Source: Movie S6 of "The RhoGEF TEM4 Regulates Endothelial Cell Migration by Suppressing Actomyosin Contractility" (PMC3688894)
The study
The authors deplete TEM4, an activator of Rho family GTPases, or the GTPase RhoC from cultured human umbilical vein endothelial cells (HUVECs) using lentiviral shRNA, and examine cell migration, the cell edge, the actin cytoskeleton and cell-substrate adhesions.

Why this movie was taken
It is the control for a comparison with RhoC-depleted cells, which are filmed in a separate movie. The HUVECs carry a non-specific (NS) control shRNA and express Lifeact, a fluorescent marker of F-actin. The caption says Lifeact-tRFP, whereas the main text describes GFP-Lifeact for this experiment; in either case the signal reports F-actin. Single greyscale panel, brighter meaning more Lifeact signal; spinning disk confocal microscopy. One frame per min for 68 min (68 frames); no clock is printed. Scale bar (white, lower left) 10 µm.

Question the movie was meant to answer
How do the cell edge and the actin filaments near it behave over time in a control endothelial cell?

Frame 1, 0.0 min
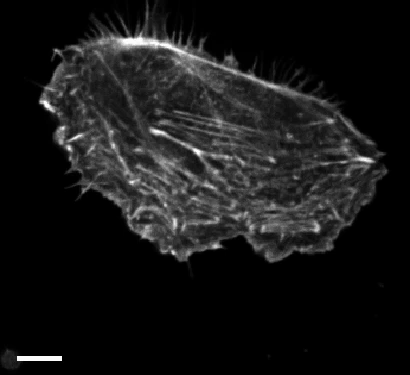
This endothelial cell moves by remodelling F-actin, which Lifeact reports. In migrating cells generally, Rac- and Arp2/3-driven branched actin pushes out thin lamellipodia. Behind them, filaments are swept rearward and bundled with myosin II into arcs, while stress fibres anchored at focal adhesions pull on the substrate. Rho GTPases, switched on by GEFs such as TEM4, help set the balance between protrusion and contraction. This cell carries the control shRNA, so it should show the normal edge cycle against which RhoC loss can be judged.

The cell already looks polarised. One long side is lobed and ragged, with a thin actin-rich rim, as expected of several lamellipodia extending or ruffling independently; in the close-up, a curved bundle lies just behind one lobe, probably a transverse arc condensing from lamellipodial actin. The opposite side is smooth and braced by a thick, continuous actin cable, which suggests tension. Thin spikes project beyond it, probably retraction fibres left on the substrate as that edge withdrew, though filopodia would look similar. Stress fibres cross the interior, several converging on a bright tip at one end of the cell, a likely strong adhesion site. The lobed side is therefore the probable front, but one frame cannot show direction.

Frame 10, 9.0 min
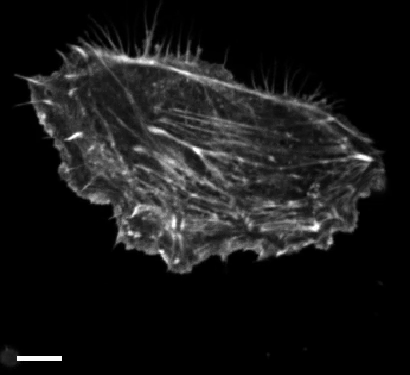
The cell is now migrating toward its lobed side: the front gains ground while the smooth rear withdraws. Protrusion is strongest at the end of the cell opposite the bright stress-fibre tip, where parts of the edge advance about 4-5 µm in 9 min. That advance is uneven. An actin-rich ruffle there brightens over 1-3 min, spreads into a dimmer lamellipodium by 4 min, shrinks to a narrow spike by 6 min and then refills, presumably as actin assembly repeatedly wins and loses against contraction. Farther along the front, one cleft fills while a neighbouring lobe draws back slightly.

A short, bright actin bundle stays almost fixed as the edge passes beyond it, as expected if a focal adhesion anchors it to the substrate. The rear cable moves inward by about 2-4 µm, probably under myosin II tension. It is fastest at first, about 0.6 µm/min near its middle over the first 6 min, then slows to about half that, as if tension or slack were being used up. Many spikes are left extending behind it, which favours retraction fibres over filopodia. From about 5 min a thin veil of membrane becomes visible outside the cable and between the bases of these fibres, so the cable is pulling away from membrane that stays behind or fills in.

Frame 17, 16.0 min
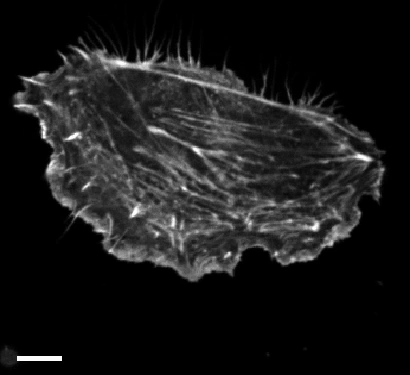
The endothelial cell is turning its separate protrusions into a broader leading edge, while its adhesion-linked actin hardly moves. The front opposite the bright stress-fibre tip gains roughly 3-5 µm as lamellipodia fill the notch between two lobes; at the adjoining corner, a lamellipodium spreads between two spikes, whose bundles may guide or support it. Elsewhere two lobes advance around a cleft whose floor stays put, perhaps held back by local tension or weak protrusion.

The arc-like bundle behind the front compacts by 12 min into a short, bright bundle that then holds position, consistent with myosin II contraction against an adhesion. A bright spike appears at the edge by 14 min, then dims as lamellipodium advances around it; it could be filopodial or the remnant of a brief retraction.

The rear cable moves inward another 1-2 µm, but its outer membrane veil lags behind and widens, so cable contraction and membrane withdrawal are not tightly coupled there.

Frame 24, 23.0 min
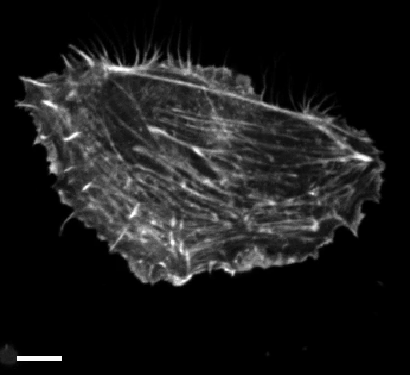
The endothelial cell is redistributing its protrusion, so parts of the front withdraw while others advance. The flank opposite the bright stress-fibre tip ruffles at 17-18 min and ends about 1-2 µm back, leaving pointed corners and an actin-rich spike. That supports a retraction remnant, probably held by adhesion. Meanwhile, the adjoining lower front advances up to about 4 µm. The cleft farther along barely moves until 21 min, then its floor gains roughly 5 µm in two minutes as a lamellipodium fills it, so its restraint was temporary.

Behind the front, a straight bundle now links an almost stationary bright actin bundle to an edge corner, and short radial bundles lengthen toward the new edge. These are probably adhesion-anchored fibres forming as the lamellipodium matures into lamella.

The rear cable moves inward by only about another 1 µm, so its retraction is still slowing, while its branch to the bright tip strengthens, consistent with tension bearing on that site. The veil outside it spreads locally outward, so it is actively protruding there, not merely lagging as I suggested earlier.

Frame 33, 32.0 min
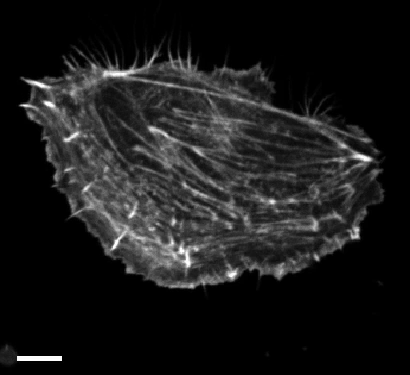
The endothelial cell's lower front goes through a full protrusion-retraction cycle and ends up smoother. The lamellipodium that filled the cleft becomes an actin-rich ruffle at 24 min, then collapses by 26 min, with about 3-4 µm lost at a reopened notch and a thin retraction fibre left behind. The edge re-advances from 29 min and nearly closes the notch by 32 min, so adhesion probably failed to stabilise the first attempt. Toward the bright stress-fibre tip, lamellipodia fill another deep cleft by roughly 5 µm; the neighbouring corner folds at 29-30 min and then compacts into a bright spot.

Opposite the tip, the flank retracts another 1-2 µm past nearly stationary actin bundles, which supports substrate anchorage. At its junction with the lower front, an actin band lies parallel to the edge by 32 min. It brightens in place between two anchored bundles, with no clear inward drift, so it is perhaps a transverse arc condensing where adhesions hold the lamella still. In spreading fibroblasts, adhesions mark the boundary between fast lamellipodial and slow lamellar actin flow (PMC2535565).

The rear cable moves inward by about 1 µm near the flank and less toward the tip, while its veil spreads roughly 4 µm along the rear across former retraction fibres. Even this contractile side can protrude, so front and rear are not strictly separated.

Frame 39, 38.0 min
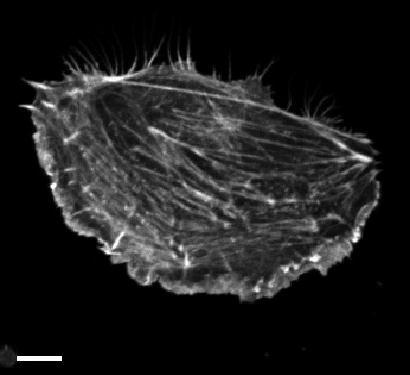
The endothelial cell renews protrusion around most of its front. The flank that had been retracting reverses and advances about 2 µm behind an actin-rich rim, and by 34 min its lamellipodium has caught up with a projecting spike. The old notch in the lower front fills, its floor gaining roughly 5-6 µm. Renewed branched-actin assembly, probably Rac-driven, would explain these advances.

Some of the new lamellipodium is short-lived. At the junction of flank and lower front it spreads, brightens at 37 min and collapses into a jagged notch with small spikes by 38 min. Toward the stress-fibre tip, a lamellipodium spreads by 36 min, then its margin condenses into bright folds, probably ruffles lifting or being swept back where adhesion is weak. Nearby actin bundles hold position through these cycles, though one fades, perhaps as its adhesion disassembles.

The rear cable moves inward by about 1 µm at its flank end but hardly at all toward the tip, while parts of the veil withdraw roughly 2-3 µm and leave thin fibres. Protrusion there was therefore transient, and net rear withdrawal continues mainly near the flank.

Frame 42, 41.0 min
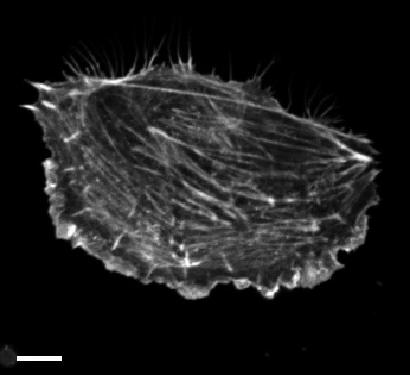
The endothelial cell repairs one part of its front while its other lamellipodia break up, so protrusion is redistributed with little overall advance. The jagged notch at the junction of flank and lower front fills within 1-2 min, and the neighbouring lower flank moves out about 2-3 µm by 40 min. By 41 min its corner has compacted into a bright, F-actin-rich fold, probably a ruffle lifting or being drawn back. The upper flank again loses about 2 µm.

The previously continuous lower lamellipodium splits at 40-41 min: one lobe persists beside a stretch that withdraws about 2-3 µm, with bright folds along its margin. Toward the stress-fibre tip, earlier folds fade as the edge spreads, then a new cleft opens between advancing lobes. Local imbalance between actin assembly, adhesion and contraction would explain such patchiness.

Behind this edge, a near-stationary bundle brightens and meets the edge-parallel actin band, probably where a transverse arc couples to an adhesion. The rear cable's end near the flank moves inward by up to about 1 µm, while the rest barely shifts.

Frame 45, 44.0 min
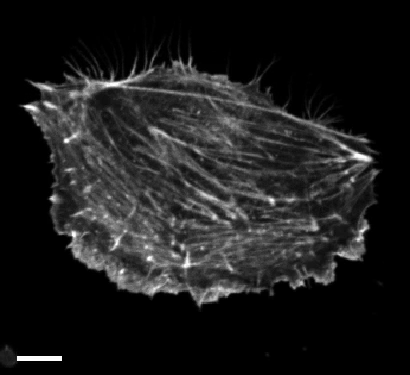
The endothelial cell consolidates its lower front into a broad lamellipodium while the adjoining flank retracts. Gaps between lobes fill by 42 min, and by 43 min an F-actin-rich sheet has advanced about 3 µm between the junction with the flank and the lower lobe, probably by branched-actin assembly. At 44 min its margin turns ragged and speckled, perhaps an early sign of ruffling. The lobe tapers to a point in line with a thin bundle running from the near-stationary bright bundle, so an anchored fibre may guide or hold the edge there.

The middle of the flank loses its actin-rich rim and withdraws about 2 µm, whereas the part nearer the rear, which had retracted just before, now barely moves. A small lobe below protrudes at 43 min, then shrinks to a bright spot. The fold at the junction breaks into short bundles, leaving a step between flank and front.

Toward the stress-fibre tip, one lobe advances about 2-3 µm while its neighbour retracts and its folds dim. The rear cable barely moves, so this is mainly local edge turnover.

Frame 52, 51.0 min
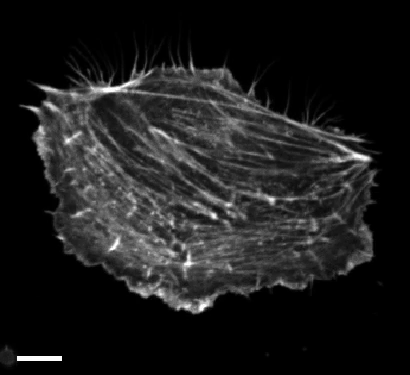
The endothelial cell shifts protrusion back to its flank and to the front near the stress-fibre tip. The flank reverses, gaining about 2-3 µm in places, and the step where it met the lower front fills by 45 min. Toward the tip, the cleft between two lobes fills by up to about 4 µm by 48 min, leaving a smoother edge.

The ragged lower lamellipodium did begin to ruffle: its margin brightens at 45-46 min while part of it draws back, partly refills by 48 min, then dims, ending about 2 µm back in places. Bright F-actin puncta gather behind it at 45-47 min, possibly folded or internalised membrane. The pointed lobe advances about 3 µm and broadens into a blunt, F-actin-rich front. Bright bundles behind hold position, consistent with adhesion outlasting these edge cycles.

Where flank meets rear, the cable moves inward another 1-2 µm while two bright actin tips at the corner stay in place and dim only slightly, so they probably remain attached as the body pulls away. Part of the veil withdraws about 3 µm to a bundle that now joins the cable, suggesting contraction regained control locally.

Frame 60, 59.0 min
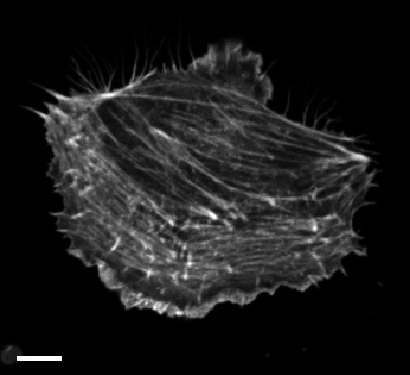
The endothelial cell now makes its largest protrusion since filming began at the supposed rear. The veil first spreads along the cable at 52-54 min, then throws out a lobe that broadens into an F-actin-rich lamellipodium by 58-59 min, about 6-8 µm beyond the earlier margin. The cable beneath persists with little movement, so membrane advance can outrun a contractile bundle. Contraction's regained control, inferred at 51 min, was brief and local; local branched-actin assembly, probably Rac-driven, would explain the reversal.

Both ends of the old front meanwhile lose ground. The upper flank withdraws 2-3 µm despite a small lobe at 54 min, and the lamellipodium near the stress-fibre tip collapses by about 2-4 µm, leaving spikes and concave edges, probably where adhesions resist retraction. At the corner where flank meets rear, the outer of the two bright actin tips fades to a thin fibre between 52 and 58 min as the cable end keeps moving inward, probably because that adhesion releases or slides. Between the two retracting ends, the lower front ruffles, smooths at 56 min and protrudes again, ending about 3 µm ahead. F-actin puncta behind it return around 54 min, then fade. Edge-parallel bundles become clearer behind the retracting flank, consistent with arc formation.

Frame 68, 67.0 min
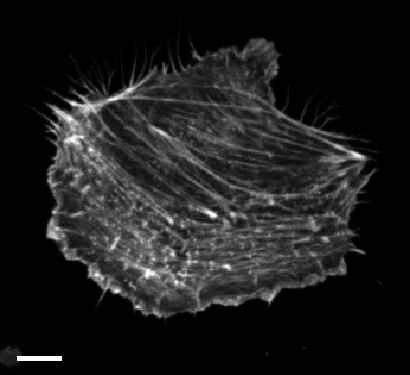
The endothelial cell swings protrusion back to its old front, then partly loses it again. A lamellipodium fills the step between flank and lower front by 62 min. By 64 min its margin ruffles, and by 66 min it has drawn back about 2 µm in places, leaving a thin retraction fibre. The lower half of the flank advances 2-3 µm past nearly fixed bundles, but its upper half keeps withdrawing, by up to about 3 µm. The lower front toward the stress-fibre tip smooths as gaps between its spikes fill.

F-actin puncta multiply behind the flank from about 63 min while the edge-parallel bundles there blur. The puncta appear behind advancing as well as retracting edge, so retraction alone cannot explain them; actin on endocytic membrane or transient actin foci are possible.

The rear lobe persists but shifts sideways: its side toward the stress-fibre tip gains about 3 µm as its far side recedes. Where flank meets rear, the corner withdraws about 2-3 µm and its second bright tip thins to a fibre by 64 min. The F-actin behind it moves inward at roughly 0.2 µm/min while the lamella elsewhere stays almost still, so contraction is probably pulling in this corner as its adhesions give way. This control cell's edge thus keeps switching locally between advance and withdrawal.

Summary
This control endothelial cell moves by combining repeated lamellipodial protrusion, probably driven by branched-actin assembly, with slower contraction of bundled actin and anchorage to the substrate. The lobed front advances from the start, but its lobes extend, ruffle and withdraw locally over about 2-10 min. One cleft fills at 22-23 min, reopens by 26 min and fills again by 38 min. Despite these reversals, parts of the lower front and its junction with the flank end roughly 10-15 µm ahead, and the cell's centre moves about 9 µm in 67 min.

Behind the edge, short bright bundles hold position as the membrane passes, as expected at adhesions. Bundles parallel to the edge become visible between and behind them, largely in place, so they may condense from lamellar actin rather than being carried in from the edge. At the rear, a thick cable moves inward by about 12 µm near the flank and about 6 µm farther toward the bright stress-fibre tip, leaving probable retraction fibres. A third or more of this happens in the first 9 min; the cable then slows, and its flank end moves longest as the corner adhesions apparently release at 52-64 min. The membrane veil outside the cable protrudes at 23-32 min, partly withdraws by 38 and 51 min, and forms a large lobe at 52-59 min that persists to 67 min.

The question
The movie answers the question clearly for the edge and partly for the filaments. The control edge alternates locally between protrusion and retraction, with adjacent regions out of step (23-26, 38-44 and 59-67 min), yet the lower front gains ground overall (compare 0, 38 and 67 min). Near the edge, F-actin brightens in ruffles and in the rims of many advancing lamellipodia. Anchored bundles outlast several edge cycles, and edge-parallel bundles appear at 32 and 59 min. The visible pattern in most of the lamella drifts by less than about 0.1 µm/min, although one frame per minute cannot resolve fast lamellipodial flow or filament assembly, and adhesions and myosin are unlabelled. The one RhoC-depleted cell in the companion movie turns over its edge at a similar rate per length, but its centre moves about 25 µm in the same time and its lamellipodial rims are brighter relative to the interior. One cell each, with display scaling that may differ, cannot establish RhoC's effect.

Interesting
1. The rear membrane makes a large lamellipodium outside an intact cable (52-59 min), in the region where the veil had spread at 23-32 min. Protrusive signalling may escape contractile control locally, or the cell may be starting to repolarise. I am confident of the event, not the cause. Rac and RhoA biosensors, local photoactivation of Rac and longer filming would test this.

2. The rear cable swings about the bright stress-fibre tip, which shifts only about 2 µm in 67 min, and it slows from about 0.6 to 0.1 µm/min or less near its middle. A long-lived adhesion at the tip may act as a pivot and steer the cell, while tension falls or resistance rises as the cable shortens. I am confident of the geometry and the slowing, moderately of the mechanism. Paxillin imaging, traction-force microscopy and laser cutting of the cable near the tip would test it.

3. F-actin puncta behind the front come and go: clusters are visible at about 9-10, 34, 45-47 and 54 min, and they multiply most widely from 63 min. They could be actin on endocytic membrane, podosome-like structures or fragments of dismantled bundles. Their recurrence is clear; their identity is not. Faster imaging with clathrin, dextran, cortactin and vinculin markers would separate these possibilities.

